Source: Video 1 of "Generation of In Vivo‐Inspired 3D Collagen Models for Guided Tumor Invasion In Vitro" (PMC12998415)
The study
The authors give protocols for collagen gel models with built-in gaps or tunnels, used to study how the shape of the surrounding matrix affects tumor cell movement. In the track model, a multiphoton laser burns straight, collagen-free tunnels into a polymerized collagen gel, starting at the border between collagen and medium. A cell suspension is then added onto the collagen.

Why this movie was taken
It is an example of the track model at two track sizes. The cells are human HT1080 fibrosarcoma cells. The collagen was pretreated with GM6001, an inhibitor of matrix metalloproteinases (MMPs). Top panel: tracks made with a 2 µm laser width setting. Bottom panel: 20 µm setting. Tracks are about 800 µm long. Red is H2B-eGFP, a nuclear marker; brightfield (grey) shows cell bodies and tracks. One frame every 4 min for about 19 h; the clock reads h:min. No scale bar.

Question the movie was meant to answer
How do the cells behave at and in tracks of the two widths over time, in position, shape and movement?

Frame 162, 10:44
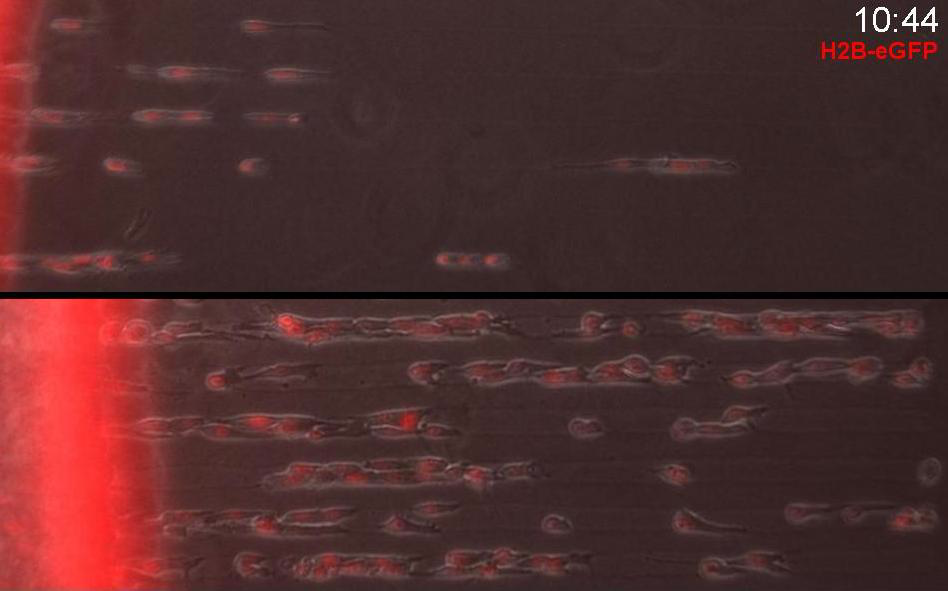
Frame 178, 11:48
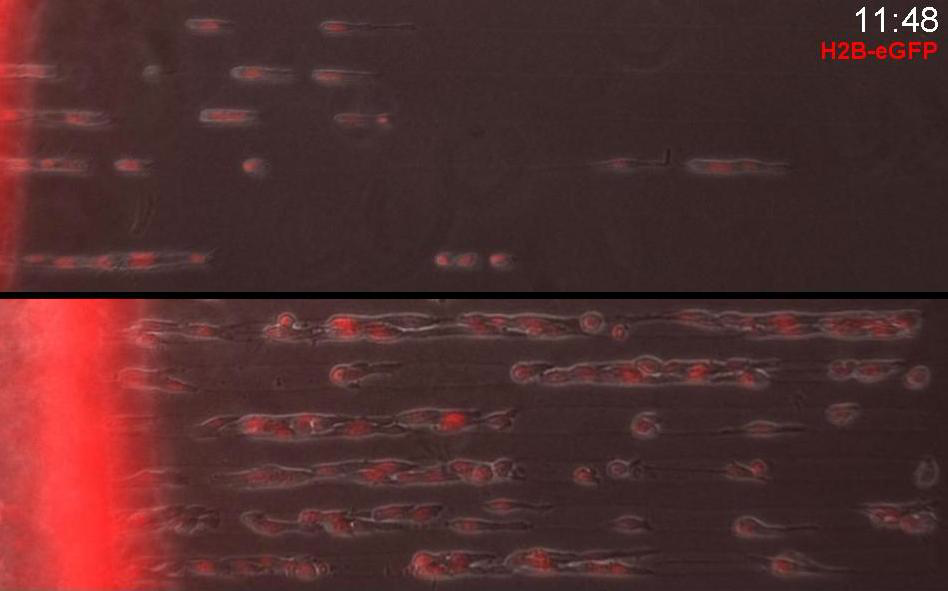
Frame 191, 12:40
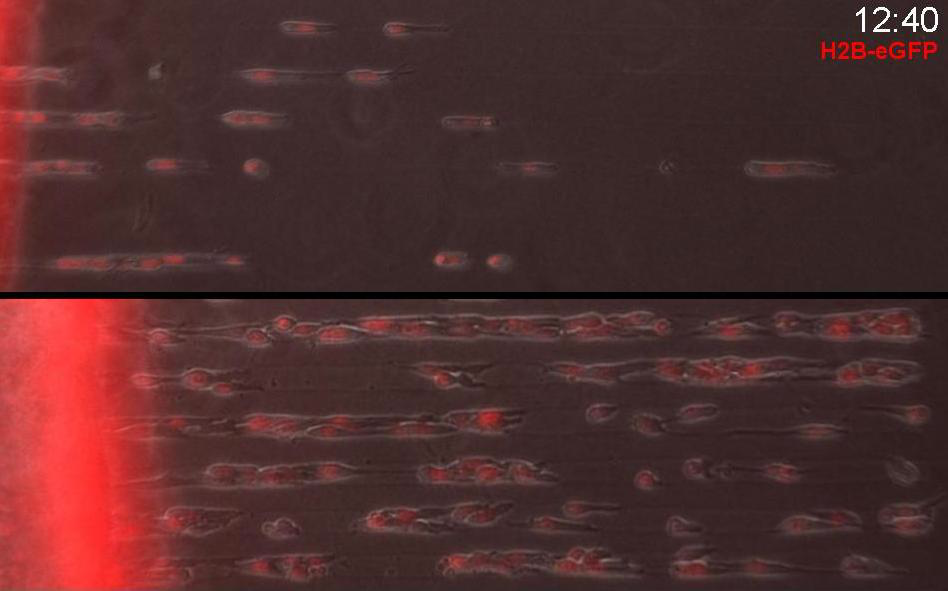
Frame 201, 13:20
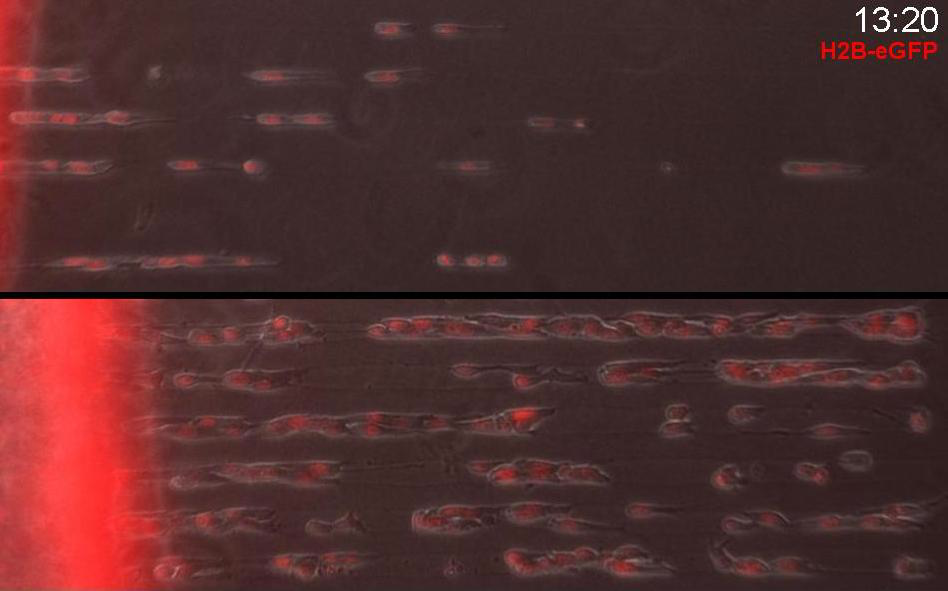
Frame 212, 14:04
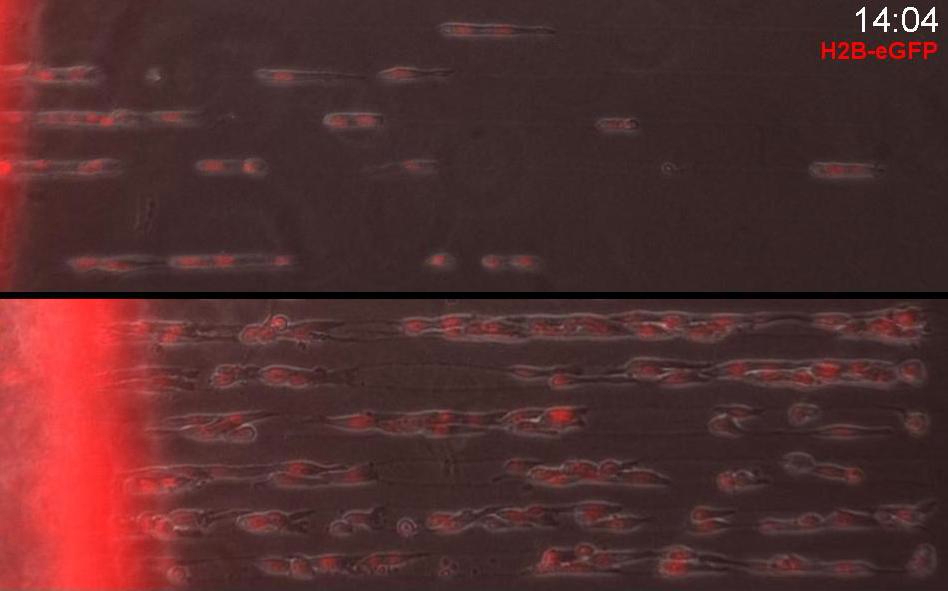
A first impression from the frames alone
A cell trapped between two neighbours shuttles back and forth, leaving each after a stay of hours. Seen: the middle nucleus moves from the front cell to the rear cell between about 10:44 and 11:16, is back near the front cell after 13:08, returns to the rear cell by 14:52 and rejoins the front cell by about 16:28, while the two end cells barely move. Known: cell contact can trigger repolarization in one-dimensional confinement. Inference: this may be a natural relaxation oscillator, with contact, dwell and polarity flip, and a dwell time roughly consistent between turns. Passive pulling by neighbours that attach and release is the alternative.

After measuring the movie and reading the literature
Shuttling cell probably swaps places with its neighbour
A tumour cell between two others in a tunnel cut narrower than a cell does go back and forth, but its stays are irregular, a neighbour moves too, and the last "trip" was probably made by its rear neighbour after the two traded places.

What cannot be tested comes first: there is no second movie, membrane label, polarity marker or second nuclear colour, so the cause of any turn stays open.

The reader saw a cell between two neighbours in the fifth narrow track shuttle with stays of hours, and proposed an oscillator. I tracked the three nuclei. About three early trips are real: the middle nucleus leaves the front cell near frame 160, stays by the rear cell for about two hours, returns forward, and runs back 51 px in 40 min at frames 216-226. Drift does not explain this.

The oscillator does not hold. The front cell covers 46 px against the middle cell's 55, and the two move together (correlation 0.58-0.67; none with the rear cell). Stays range from about 20 min to over two hours.

The last trip probably belongs to another cell. Middle and rear nuclei merge at frames 229-234. Before, the rear nucleus is brighter in 65 of 65 frames with non-overlapping windows; afterwards the one left behind is brighter in 0 of 20. The flip is three times any earlier shift. I infer that the cells passed each other, though opposite brightness changes could mimic this.

I then scored other merges in narrow tracks. In track 4 the rear nucleus is brighter in 32 of 34 resolved frames before overlap and 0 of 14 after; the dim front cell came out behind. Track 1 went the other way: after about 80 min unresolved, the order was kept (28/28, then 35/35). So 2 of 3 scorable merges look like swaps; at least four more could not be scored, and this is no rate.

Trapping between two cells is not needed for reversal: a pair in track 1 turns back with no cell ahead, and a cell in track 4 runs back and then parks beside another. A plainer reason for the gathering is possible: nuclear signal in track 5 never passes 541 px, while track 4 reaches 879. The paper's Fig 6C shows narrow tracks with faulty ends and offset tiles. No such fault is visible in this movie.

All seven figures were opened; none shows reversals or swaps. Beunk 2022 reports occasional backward movement in wide tracks and 3-8 fold widening of narrow ones. Walk-past is a known collision outcome, 1.6% in neural crest.

Verdict: shuttling partly real, oscillator unsupported, two probable swaps in a new setting for a known behaviour.

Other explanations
1. Relaxation oscillator with a fixed dwell: about 0.05. For: about 3 trips that turn near a neighbour. Against: unequal dwells, moving front neighbour, identity lost at the last trip.
2. Contact inhibition of locomotion at single turns, without a clock: about 0.3 as contributor. For: departures follow contact. Against: contact lasts 20 min to over 2 h; elsewhere cells park or travel together. Untested.
3. Pulling by attached neighbours: about 0.35 as contributor. For: middle-front correlation; thin phase structures between cells at frames 200-205. Against: the fast backward run goes towards a rear cell across a gap without visible strand. Untested without a membrane label.
4. Track fault near 500-541 px that stops forward motion: about 0.45 as contributor to why the cells stay there. For: checks. Against: cells may simply have turned for other reasons; no collagen channel in this movie.
5. Bounce with opposite brightness changes instead of a swap: about 0.25. For: track 1 pair did keep order after a long overlap; brightness can change with depth or compression. Against: flip is three times any earlier shift, holds in non-overlapping windows.
6. Nuclei in one multinucleate body: about 0.05. Against: separate outlines and gaps at 209-224, boundary at 237.
7. Drift: under 0.02.

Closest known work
NEAREST, opened in part: PMC9110550 (Beunk 2022). Same cells, track type and MMP inhibitor; reports occasional backward movement in wide tracks, file-like groups, and 3-8 fold widening of narrow tracks. The passages read give no contact-by-contact outcomes and no swaps in narrow tracks.
PMC5161303, opened: model of collisions on stripes with reversal, sticking, walk-past and chaining; cites 73.3% reversal, 25.1% sticking, 1.6% walk-past in neural crest. Same outcome classes; differs in being a model on open 2D stripes.
PMC3773336, opened: 1D collision assay with separation, sticking and walk-past in neural crest on fibronectin lines.
PMC7985374, opened in passages: confined MDA-MB-231 doublets; no swap in the passages read.
PMC10695941 and PMC6589087: search results only (16, 34).
Left as new: 2 probable walk-pasts by HT1080 cells in soft collagen tracks cut with a 2 µm setting.

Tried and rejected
A first crop showed the wide-track panel and was discarded. Gaussian fits fail at frames 229-237 (spurious rear positions 378-417); ordering there rests on brightness before and after. A first track 4 control window mixed three nuclei (SD 0.46). Unscored merges: track 3 rear pair (after-ratio 0.08, nearly equal brightness; before SD 0.63), track 3 front pair early (only 5 frames before) and late (only 2 frames before), and the merge after a division in track 4 (frames 66-83). Merges near the entrance of track 5 (frames 60-88) were seen but not scored, so the 2 of 3 is not a rate. In a check the track 1 value of 849 is the clock text, not a cell. Separate searches for swapping, trains and HT1080 collisions (22-25, 33, 34) found nothing closer.

